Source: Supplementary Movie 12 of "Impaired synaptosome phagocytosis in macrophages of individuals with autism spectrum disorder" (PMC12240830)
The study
The authors grow macrophages from human blood monocytes of typically developed (TD) people and people with autism spectrum disorder, feed them synaptosomes purified from human iPSC-derived neurons, and measure uptake. They also use siRNA to test the role of the surface receptor CD209.

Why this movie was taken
It belongs to the knockdown experiment, which compares CD209 siRNA, non-targeting siRNA and sham treatment. Here, M-CSF-induced macrophages from one TD donor (TD10) received non-targeting siRNA, a control, on day 3 and were collected for the assay on day 6. The synaptosomes carry pHrodo Red, a dye that brightens as its surroundings become more acidic, as in phagolysosomes. This is the Texas Red channel (label TxsR), shown in grey; the macrophages themselves are not labelled. A companion movie shows phase contrast. Single panel, 20x objective, one image every 9 min for 90 min, starting immediately after synaptosomes were added. Printed scale bar 10 µm.

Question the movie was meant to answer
Does pHrodo signal change over 90 min in macrophages given control siRNA, and if so where and how much?

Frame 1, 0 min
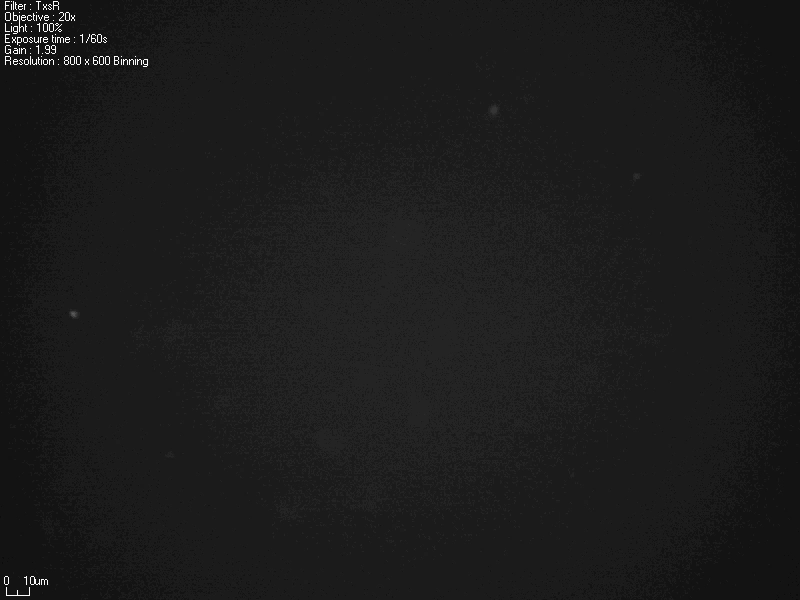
Human monocyte-derived macrophages are being offered synaptosomes, the resealed, pinched-off nerve terminals of iPSC-derived neurons, as a stand-in for the synaptic material that phagocytes clear in the brain. In macrophages generally, surface receptors bind such a particle, actin drives membrane around it, and the sealed phagosome then fuses with endosomes and lysosomes while V-ATPase pumps in protons. CD209, a C-type lectin that recognises mannose- and fucose-bearing glycans, is the candidate receptor here. Non-targeting siRNA engages the RNAi machinery without being designed to silence CD209, so these cells should show uptake with the receptor still present. pHrodo Red reports the late step, acidification; bound or newly swallowed cargo at near-neutral pH stays dim.

At this moment the cargo has barely begun to meet acid. Only a few faint, isolated puncta stand above a dark field, and the close-up region contains no distinct bright compartment; the weak central haze is probably uneven illumination. The puncta may be synaptosome clumps with residual neutral-pH fluorescence, or autofluorescent material; acidified phagosomes are less likely so soon after addition. The unlabelled macrophages cannot be located in this channel, so darkness here means little acidified cargo, not absent cells or absent binding.

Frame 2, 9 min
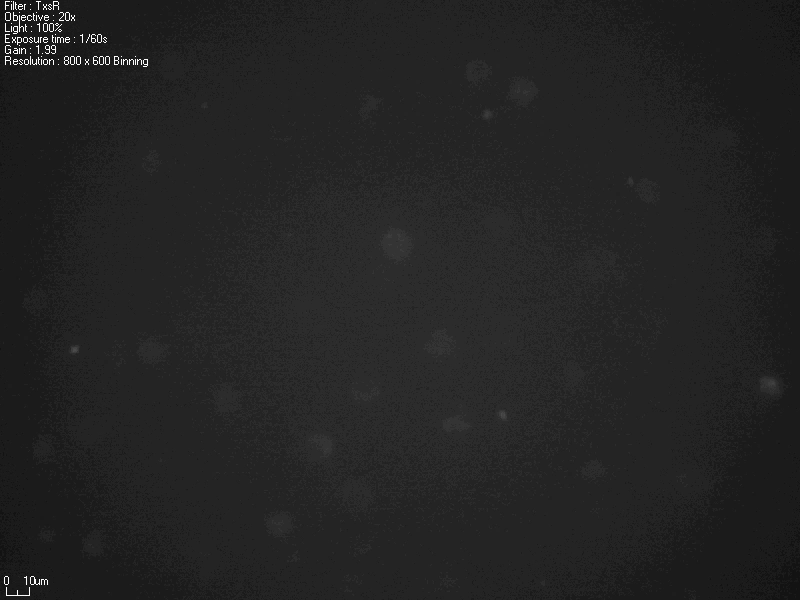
The macrophages have probably begun binding and taking in synaptosomes, and the earliest cargo may be starting to acidify. About twenty faint, rounded patches roughly 10–15 µm across now stand out where at most a few hints were visible before. Their size and spacing fit whole macrophages, so my earlier statement that the cells cannot be located in this channel needs softening. Most glow weakly and diffusely, as many small, mildly acidic compartments below the resolution limit would. The brightest body, near the right edge, is a poor example of uptake: in the companion phase view it is a small, low-contrast disc without the bright, granular body of a macrophage, so it may be a synaptosome aggregate or a dead cell.

In macrophages generally, phagosomes can begin acidifying within minutes of sealing, so the timing is plausible. However, neutral-pH dye on surface-bound synaptosomes, or autofluorescence brought into view by a focus change, could look similar; the background has also risen, and the phase view is still clouded by out-of-focus material. The sharp puncta, some lying beside cells, have not clearly brightened and may be uningested clumps.

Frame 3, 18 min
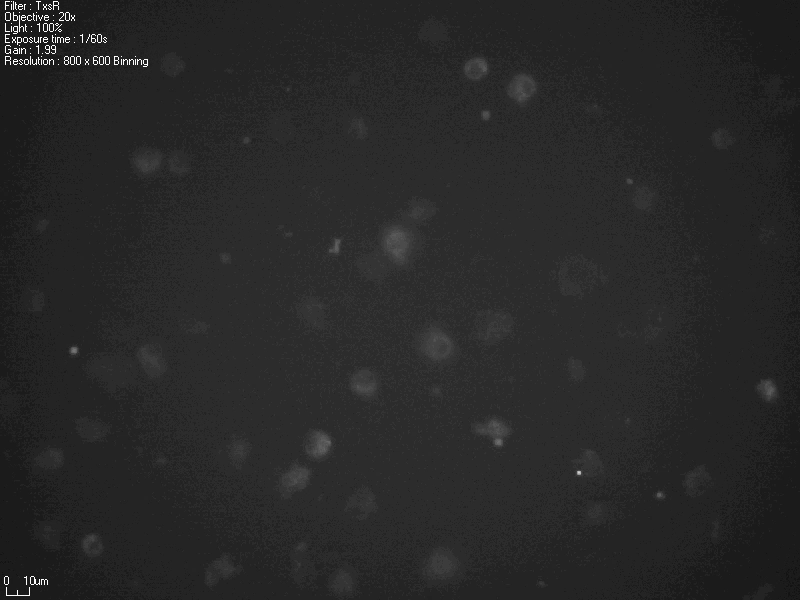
Acid-exposed synaptosome cargo is probably building up across much of the macrophage population. The cells already visible at 9 min have mostly brightened, and others have risen into view, giving roughly forty faint to moderately bright bodies. Some of this gain is probably optical, because the companion phase view clears over the same interval and isolated clumps outside cells also brighten by roughly half or more. The clearest cells gain several-fold, however, which favours a real cell-associated rise on top of it.

Several cells, including the pair near the top and one near the centre, now have a brighter rim around a darker middle. Vesicles packed around an unlabelled nucleus or large vacuole would look like this, but so would synaptosomes bound at the surface, and this resolution cannot separate them. The unequal brightness suggests cells differ in how much they have taken up or how far acidification has advanced.

Below the centre, an elongated macrophage appears to have moved about 17 µm and now touches a bright clump. That clump also shifted, so this could be capture or chance contact; engulfment is not shown.

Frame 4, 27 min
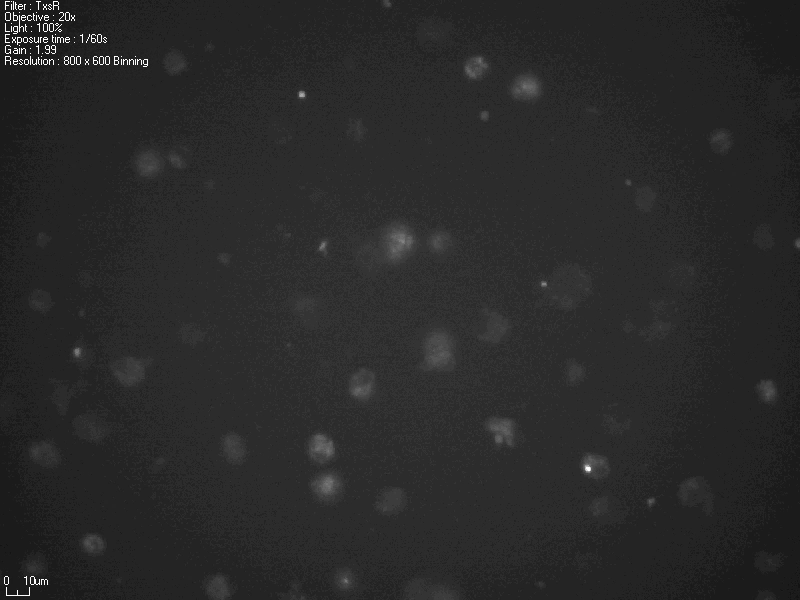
The macrophages are probably now concentrating synaptosome cargo into acidic compartments: signal has become more granular within cells while rising only modestly across the population. Several rimmed cells, including the top pair, now show bright patches across the cell body, and the cell left of centre holds its signal mostly on one side of a darker area. Clustered or fusing phagosomes would do this, so internal cargo looks more likely than a purely surface-bound rim, although cell rotation or focus could contribute.

The best capture candidate is at lower right. A compact clump that sat at the edge of a faint macrophage now overlaps the cell body, and both have brightened, as expected if it was engulfed and is acidifying; a clump lying on top of the cell remains possible.

The formerly elongated macrophage below the centre now has a lobe beside its clump, perhaps a pseudopod or early phagocytic cup. That clump has not brightened, so nothing yet shows it has reached acid.

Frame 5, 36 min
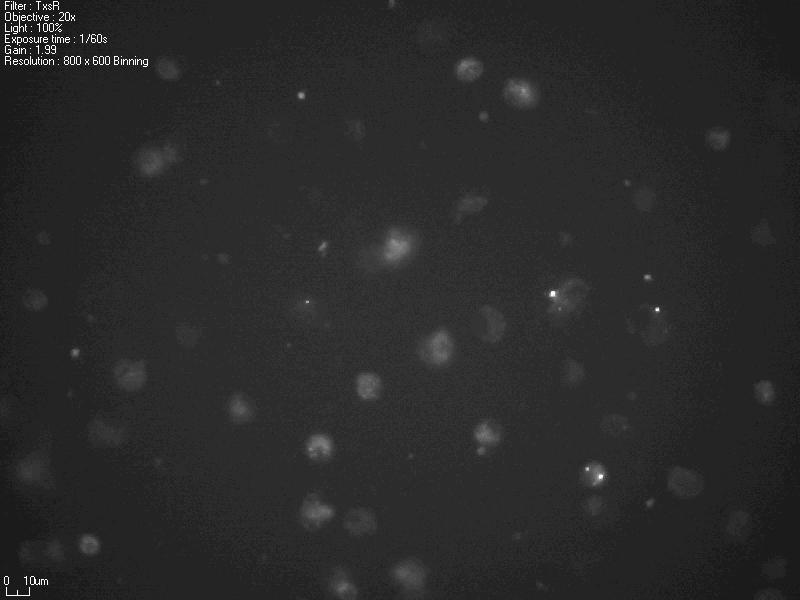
Macrophages are now probably delivering larger synaptosome clumps to acid, while diffuse signal across the population changes little. The lower-right capture candidate holds two bright spots on opposite sides of a brighter cell body, where one stood before. Its clump may have split, or a second phagosome may have acidified; two positions inside the cell outline strengthen the case for engulfment.

The large, faint macrophage right of centre is a second candidate. The clump beside it has moved onto its margin and brightened sharply, and the nearby cell body has brightened with a second small spot. Capture followed by early acidification fits, though clumping or sharper focus could contribute. Two other dim cells also carry new points, perhaps only bound cargo.

The macrophage below the centre has lost its lobe and rounded up, yet its clump remains outside and no brighter: contact has lasted about 18 min without visible engulfment, weakening the phagocytic-cup reading.

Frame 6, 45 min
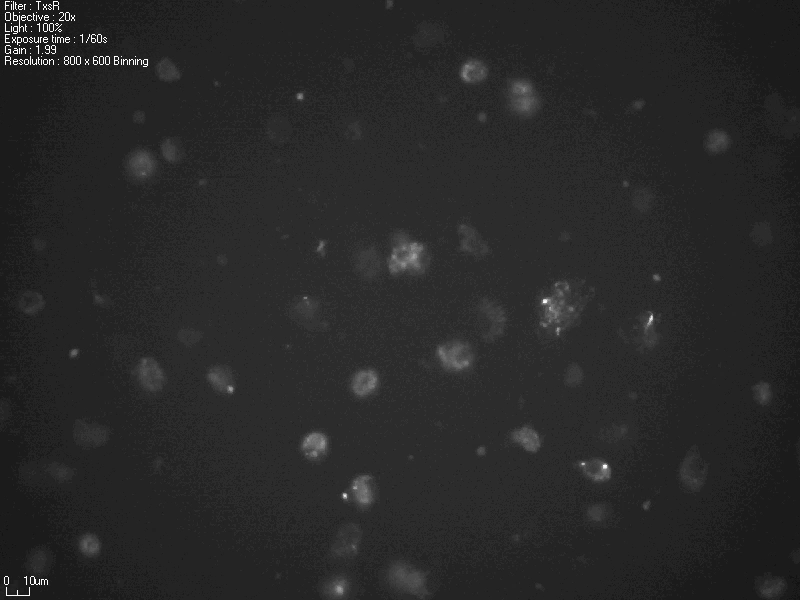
Macrophages are probably still acidifying cargo, most clearly in the large cell right of centre. There, one dominant clump and a tiny second spot at 36 min have become at least fifteen puncta, some ring-like, spread through the cell body, and the cell's total signal has risen by about half. Acidification of many small phagosomes, or fission of phagolysosomes, would do this. The companion phase view shows the cell flattening from compact to widely spread in the same interval, so part of the scatter is existing vesicles being laid out side by side. A flat macrophage nearer the right edge has doubled its signal, its single point now a short streak. The cell above centre has also resolved into granules around dark, rounded spaces, perhaps vacuoles.

The lower-right macrophage has elongated and keeps two bright spots at opposite sides of a dark centre, as retained cargo displaced by a nucleus or vacuole would be. Other cells carry new bright points at their margins, possibly freshly bound cargo.

The macrophage below the centre has crawled about 17 µm away, leaving its clump behind: that contact did not end in engulfment, so my phagocytic-cup suggestion was wrong. Overall signal rises only modestly, so the gain is concentrated in a few cells.

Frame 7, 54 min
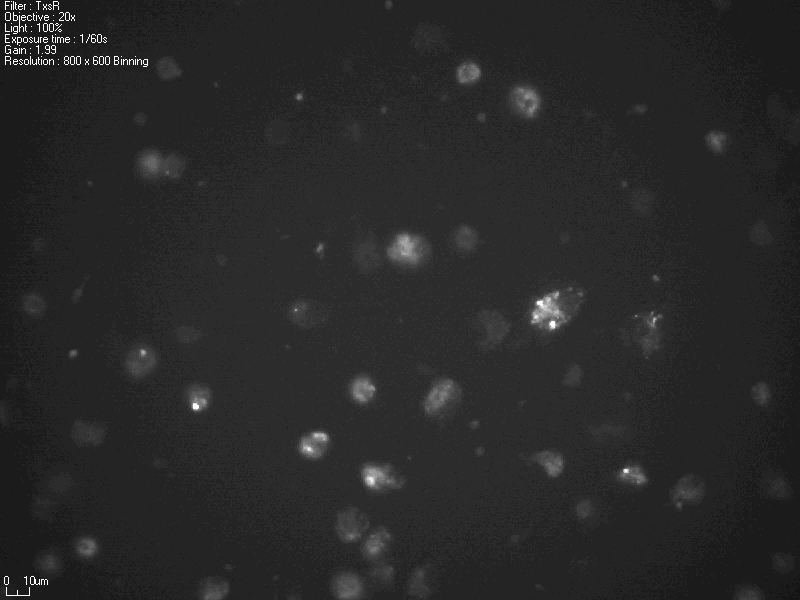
Macrophages are probably adding acidified cargo faster again, after two slower intervals. The large cell right of centre shows this best: its total signal has roughly doubled, and its scattered puncta have become a brighter, more crowded patch on one side, leaving the opposite lobe faint. Transport toward the nucleus could gather the vesicles, but gathering alone would not double the signal, so more cargo has probably reached acid; the nucleus cannot be seen and fusion is not resolved.

Two marginal clumps now look captured. Left of centre, a macrophage has moved about 12 µm with its clump, which is brighter and now lies within the cell outline. Near the bottom, a clump just outside a cell is no longer separate, and that cell has elongated and gained a bright patch on the same side. Overlap without engulfment remains possible for both.

The lower-right macrophage has travelled about 16 µm and compacted, keeping one dominant spot among dimmer patches, so cargo-bearing cells stay motile. The cell above centre has lost its sharp granules, probably through rounding or focus. Many faint cells barely change, so the response remains uneven.

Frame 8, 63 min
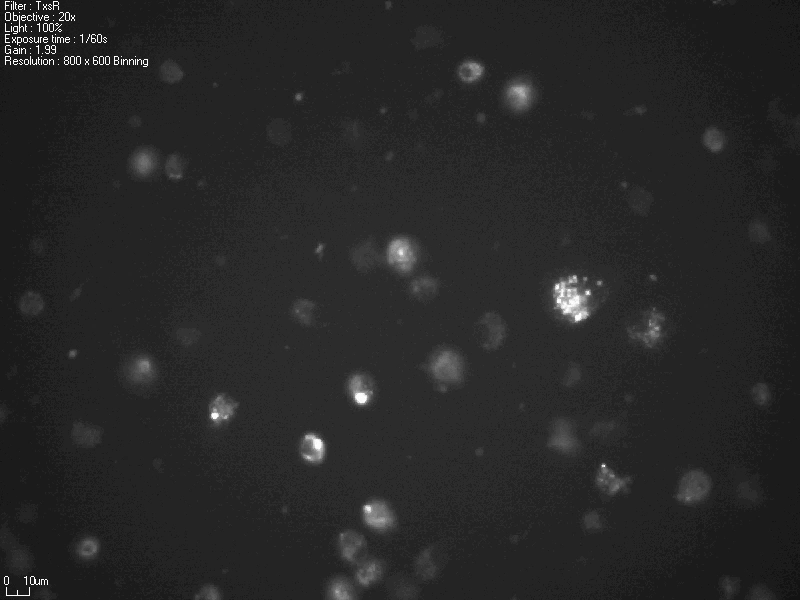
Macrophages are probably still acidifying cargo, with the clearest new compartment in the cell just left of and below centre. That cell had only patchy signal at 54 min and now holds one intense spot several micrometres wide at its lower edge. No comparably bright clump lay nearby, so abrupt acidification of a large phagosome, or merging of smaller ones, fits best; a dim clump brightening after capture is also possible. Isolated clumps elsewhere barely change, arguing against a general rise in detected signal.

The large cell right of centre makes the biggest single gain, about 60% more signal. It has moved about 10 µm and its outline has become rounder, but the companion phase view shows it still spread flat, which helps its load resolve into about two dozen packed, separate puncta. Clustering without much fusion therefore accounts for the crowded patch of 54 min. The flat macrophage nearer the right edge also gains about half, as several puncta.

Both capture candidates from 54 min have crawled another 11–16 µm, still carrying bright spots, which strengthens firm attachment or engulfment. The lower-right macrophage's main spot now sits at its margin, so that one's internal position is less certain.

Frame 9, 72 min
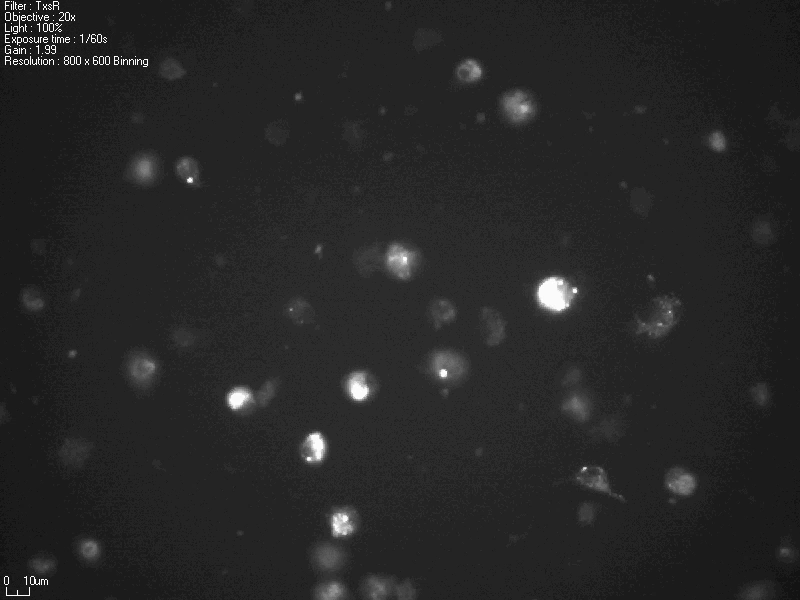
Several macrophages have probably moved into stronger acidification, and the area of saturated signal grows more than in any earlier interval, though still in a minority of cells. Cell shape accounts for part of this. The large cell right of centre has become a nearly continuous, saturated mass because it has rounded up from a flat spread to a compact body, as the companion phase view shows; its detectable signal rises only about 15%, a lower limit because of saturation, so the dense mass does not show fusion. The left-of-centre capture candidate has likewise contracted, turning separate granules into one mass, but its signal rises by about three quarters, more than repacking should give. The cell left of and below centre stays rounded throughout, yet signal previously bright at one edge now glows across most of its body: a cleaner case of falling pH or new cargo.

New compact spots appear in a diffuse cell just below centre and at the edge of an upper-left cell. The first is probably a newly acidified phagosome: the dim body beneath that cell remains outside, so it is not the source. Isolated clumps and many faint cells barely change, again arguing against a general signal rise.

The lower-right macrophage has crawled about 8 µm, trailing a thin tail, probably a retracting rear, with its main spot still at its margin.

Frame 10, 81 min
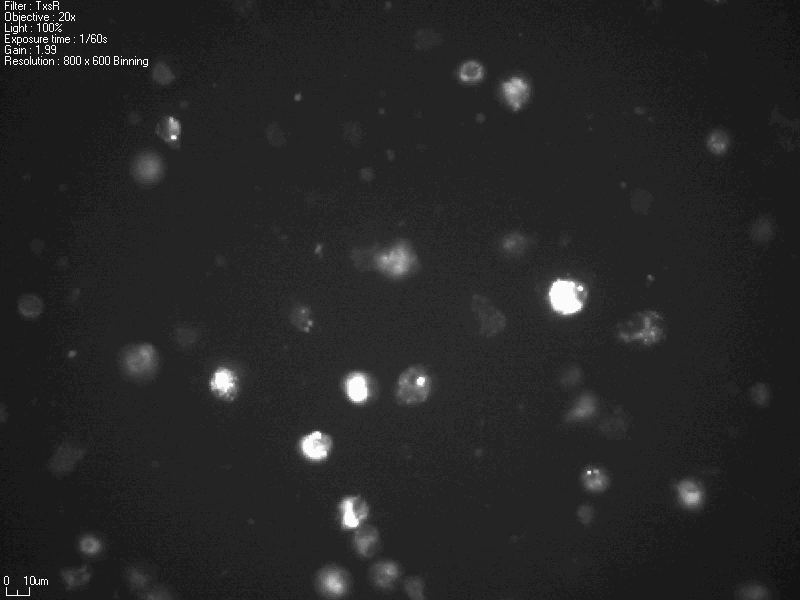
Macrophages are probably still acidifying cargo, with the largest gain of any interval so far, again mostly in cells already carrying a heavy load. The macrophage left of and below centre is now almost uniformly saturated, and its lower-left neighbour's signal has risen by about half and spread into a broad arc around a dimmer region, as phagosomes packed around a nucleus or vacuole would look. A macrophage near the lower-right edge, faint through the first half of the movie and brightening since, now glows strongly. The large cell right of centre stays saturated, so any further gain there cannot be read.

Cargo also travels with moving cells. The diffuse cell below centre has crawled about 16 µm and the upper-left cell about 19 µm, each keeping its bright spot, which favours engulfment but does not exclude firm attachment. The left-of-centre cell has spread out again in the companion phase view, and its dense mass resolves into puncta, so reversible packing explains that mass better than complete fusion.

A faint cell left of centre now shows several small spots, perhaps early acidification. The lower-right macrophage has rounded up without its tail, consistent with rear retraction. Isolated clumps barely change.

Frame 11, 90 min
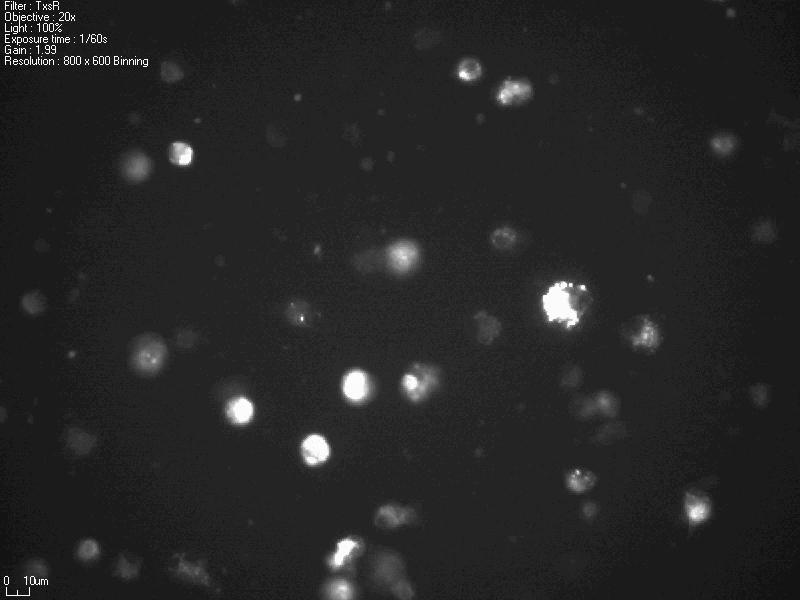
Macrophages are probably still adding acidified cargo at 90 min, with no clear plateau: total signal rises almost as much as in the previous interval, mostly in cells already loaded. The left-of-centre cell has crawled about 14 µm and compacted into a saturated mass, and its lower-right neighbour has nearly filled in. The upper-left cell has moved another 11 µm, about doubled its signal and now glows across most of its body, and the macrophage near the lower-right edge has just reached saturation. The diffuse cell below centre has a broader bright patch, as further acidification or phagosome clustering would produce, though focus may contribute.

The large cell right of centre has flattened again in the companion phase view and shows separate puncta around a saturated core. Its load thus looked dense while it was rounded and granular while it was spread, so its phagosomes have not all fused. The faint cell left of centre keeps one sharp spot but has not progressed clearly.

Isolated clumps stay dim, so this control donor shows strong, cell-associated pHrodo gain in a minority of macrophages and weak signal in many others. Saturation hides the full gain, and CD209's contribution cannot be judged without the knockdown.

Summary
Macrophages bind synaptosomes, enclose them in phagosomes and, as known from other work, acidify these with V-ATPase and lysosomal fusion; pHrodo brightens at that late step. At 0 min almost nothing glowed. By 18–27 min roughly forty cells showed faint, increasingly granular signal, probably from small, mildly acidic compartments, although part of the rise to 18 min is optical, and surface-bound dye or autofluorescence could contribute. From 36 min gain became concentrated in fewer cells. The large macrophage right of centre went from one bright clump at its edge to at least fifteen puncta at 45 min and a saturated mass at 72 min. The companion phase view shows that it was spread flat when granular (45–63 and 90 min) and rounded when dense (72–81 min), and a left-of-centre cell behaves similarly, so dense masses reflect packing more than fusion. Two cells left of and below centre filled between 63 and 90 min while staying round, a cleaner sign of more acidified cargo, and a faint cell near the lower-right edge became bright by 90 min. Many cells crawled with their bright spots, favouring engulfment over loose contact. Isolated clumps stayed dim or slowly faded after about 27 min, so brightening depended mainly on association with cells.

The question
Yes: pHrodo signal rises strongly over 90 min, in cell-associated puncta and clusters. From 18 min, when the view is clear, to 90 min the total rises about five-fold, a lower limit because of saturation, with the largest steps after 72 min and no clear plateau. By the end, roughly eight to ten cells are bright or saturated, while many remain faint. The movie answers whether and where clearly, but how much only partly: saturation hides the peak, focus and cell rounding alter apparent brightness, and surface-bound cargo cannot always be excluded. In companion movies of the same donor, total signal also rises about five-fold in the sham field and about three-fold, slowing after 72 min, in the CD209-siRNA field. These are single, partly saturated fields of different cell density, so they do not establish an effect of CD209 or of control siRNA.

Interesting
1. Uptake is very uneven, and early load predicts late gain poorly. Some cells faint at 45 min were bright by 90 min, while several large, spread macrophages visible in phase stayed nearly dark. This could reflect receptor level, maturation state or local cargo supply. I am confident of the unevenness, less of its cause. Unsaturated single-cell tracking followed by CD209 and maturation-marker staining would test it.

2. One macrophage below the centre touched a clump from 18 to 36 min, then had left it by 45 min. Contact may be insufficient without the right ligands, or the clump may not be a synaptosome. The departure is clear; rejection is a guess. A pH-insensitive synaptosome label with membrane imaging would help.

3. The lower-right macrophage had one of the brightest early spots, yet from 27 to 90 min its whole-cell signal rose less than two-fold, while some cells gained six-fold or more. It did not dim overall, although its main spot weakened. It may have met little further cargo after one large clump, or divided, degraded or partly lost that cargo. I am confident of the small gain, not of its cause. Z-stacks with a pH-insensitive dye and LAMP1 would separate these possibilities.

